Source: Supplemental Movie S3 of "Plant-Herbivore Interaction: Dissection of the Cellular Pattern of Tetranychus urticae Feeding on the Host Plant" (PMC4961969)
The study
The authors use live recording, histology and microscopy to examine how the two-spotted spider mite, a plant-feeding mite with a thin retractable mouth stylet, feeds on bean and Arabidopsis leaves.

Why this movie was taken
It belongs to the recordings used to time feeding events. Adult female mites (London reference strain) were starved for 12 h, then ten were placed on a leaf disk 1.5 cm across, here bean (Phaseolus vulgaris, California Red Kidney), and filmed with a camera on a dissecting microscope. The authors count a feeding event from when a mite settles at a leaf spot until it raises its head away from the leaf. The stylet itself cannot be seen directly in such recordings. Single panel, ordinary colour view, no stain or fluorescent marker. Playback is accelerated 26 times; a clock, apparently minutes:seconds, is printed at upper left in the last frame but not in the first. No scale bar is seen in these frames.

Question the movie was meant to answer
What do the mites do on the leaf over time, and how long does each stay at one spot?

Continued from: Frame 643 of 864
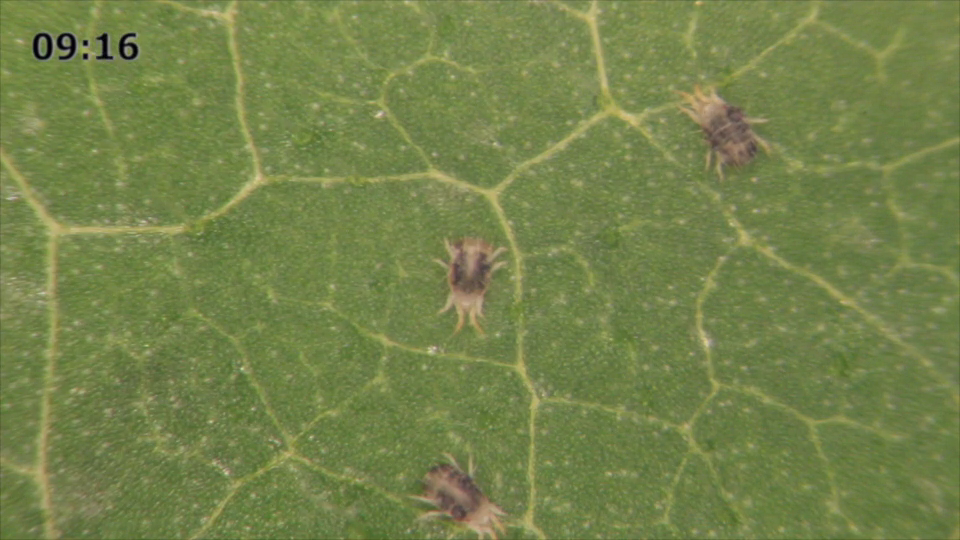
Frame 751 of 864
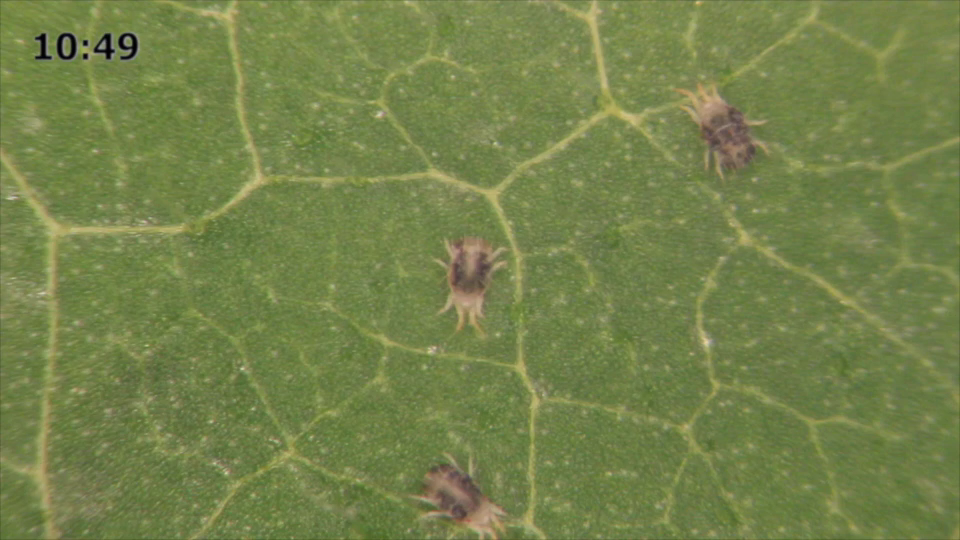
All three mites stay settled for another 93 seconds, so no possible feeding event visibly starts or ends. The mite that entered later has now held its place for about three minutes; it turns back a few degrees at about 9:37, and from 9:46 its body is still. That is much longer than the pauses of a few seconds seen during searching, so feeding becomes more plausible, though rest still cannot be excluded.

The neighbour makes only slight foreleg adjustments and the third mite does not visibly change, bringing both stays to 10:49. Both were already in place when recording began, so these are minimum durations, already more than twice the first walker's five-minute stay. Similarly starved females on one leaf therefore differ widely in how long they stay, perhaps because the yield of nearby mesophyll or their own feeding state differs. The neighbour's gut pattern, which changed earlier, is now steady, so gut movement is not continuous through a stay. The other gut patches and the surrounding lamina show no clear change, so neither intake nor cell emptying can be measured here.

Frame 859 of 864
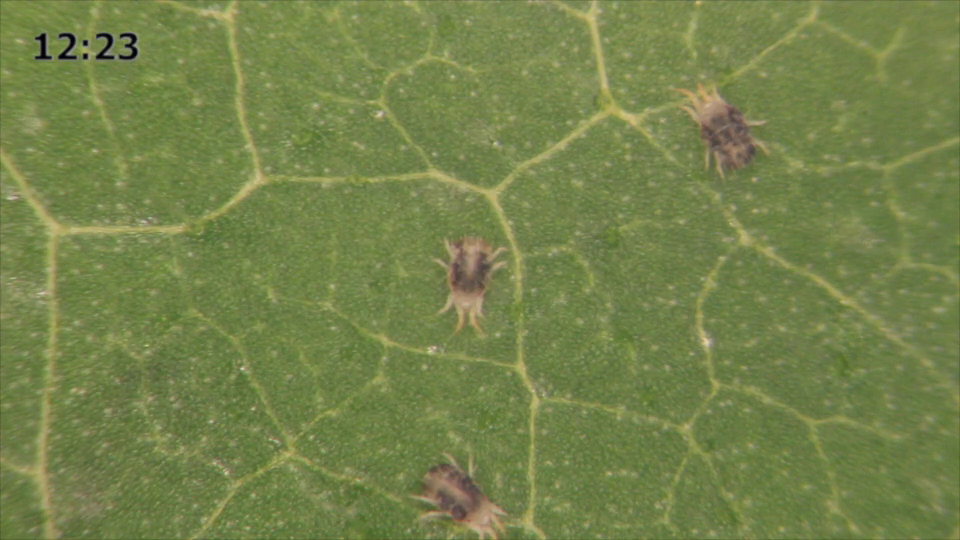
All three mites stay settled for another 94 seconds, so no possible feeding event visibly starts or ends. The mite that entered later has now held its place for about four and three-quarter minutes, close to the first walker's whole stay of about five. The neighbour and third mite reach at least 12:23. With the recording about to end, only the first walker's stay has both its start and end in view; the other three are minimum durations.

Such stillness in starved females remains most consistent with an inserted stylet and slow draining of mesophyll, though rest is not excluded. Earlier notes suggested that long stays could mean several cells were emptied, but duration alone does not show this, because one cell may occupy the stylet for many minutes. No clear change in the gut patches or surrounding lamina helps to decide, so drained cells would have to be sought in stained leaf tissue.

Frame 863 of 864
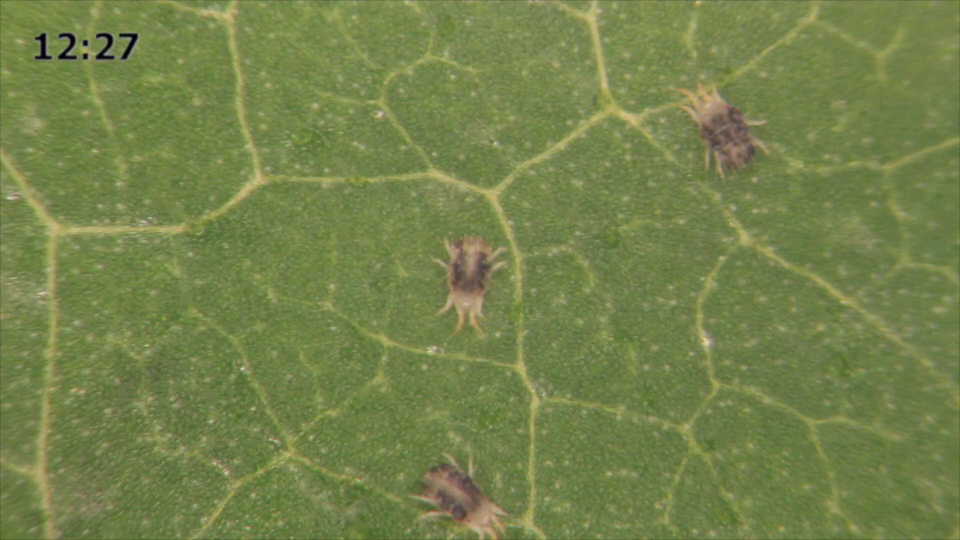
All three mites hold their places for the last four seconds, without a visible head raise or departure, so the recording cuts off their stays rather than showing them end. The mite that entered later has stayed for at least about four minutes and fifty seconds, and the neighbour and third mite for at least 12:27. These stays cannot be averaged as if complete, because that would underestimate how long starved females remain at one spot.

Across the movie, the mites search in short walks with pauses of seconds, then stay for minutes. That pattern fits a slow feeding step, probably stylet probing, saliva delivery and pumping of mesophyll contents, separated by quick moves to fresh tissue. Rest would also hold a mite still, and the hidden stylet leaves that unresolved.

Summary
Two-spotted spider mites alternate short searches with long stays at one leaf spot. Other work shows that a settled mite passes its stylet through a stomatal pore or between epidermal cells (PMC11288753), injects saliva and takes up one mesophyll cell's contents at a time (PMC6142783). Here the stylet is hidden, so stays are only possible feeding events, although the authors use the start and end of one stay as their examples of a feeding event beginning and ending.

One mite walked for about 20 seconds, met a neighbour, turned aside and settled on lamina just beyond a vein. It kept its spot from about 0:24, pivoted around its head in sudden steps between 3:07 and 4:40, grew restless from 5:22 and left its spot at about 5:35. It passed the third mite and was out of view by 6:12. A mite with the same gut pattern, probably the same female, entered at about 7:05, crossed a vein, slowed and settled at about 7:37–7:58, remaining until 12:27. The neighbour and third mite stayed throughout. The neighbour's dark gut area crept backward between about 3:30 and 7:00 and then held steady, so its gut contents probably moved or filled; this does not measure intake. The lamina showed no obvious whitening, only a slight brightening where the walker's head had been.

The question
The movie answers this partly. Mites search in walks with pauses of seconds, touch the surface and other mites with their forelegs, then stay for minutes. Frames 1 to 133 show the first walker settling, and frames 325 to 411 show it turning and leaving. Its stay, a little over five minutes, is the only one with both ends in view. Frames 497 to 643 show the later mite arriving and settling; by frame 863 it had stayed at least about four and a half minutes. The neighbour and third mite stayed at least 12:27, though a small reset of the neighbour's legs and body at 3:10–3:28 could divide its stay into two insertions. No head raise was resolved, so durations measure time at a spot, not proven feeding.

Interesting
First, the walker swung its hind body about 20 degrees in abrupt steps while its head kept its place, and the later mite made a similar swing of about 10 degrees. An inserted stylet may act as a pivot, perhaps while being redirected to another cell. The movement is clear, its cause uncertain. Filming from the side, or staining for dead cells beneath pivoting and non-pivoting mites, would test this.

Second, the neighbour's dark gut area extended backward by about a tenth of its body length over some three and a half minutes, and a pale cross-line at its edge vanished. Ingested cell contents may have filled the gut, or gut muscles may have shifted older contents; swelling or tilting of the body could add to it. The change is clear, its cause uncertain. Feeding mites on dyed fluid, and comparing them with settled mites denied food, would separate filling from movement.

Third, the neighbour and third mite did not leave when the walker came within leg's reach, whereas the walker turned aside. Feeding may raise the threshold for disturbance, or rest may do the same. Confidence is low with two encounters. Touching settled and walking mites with a fine hair, while recording stylet penetration electrically, could separate these.

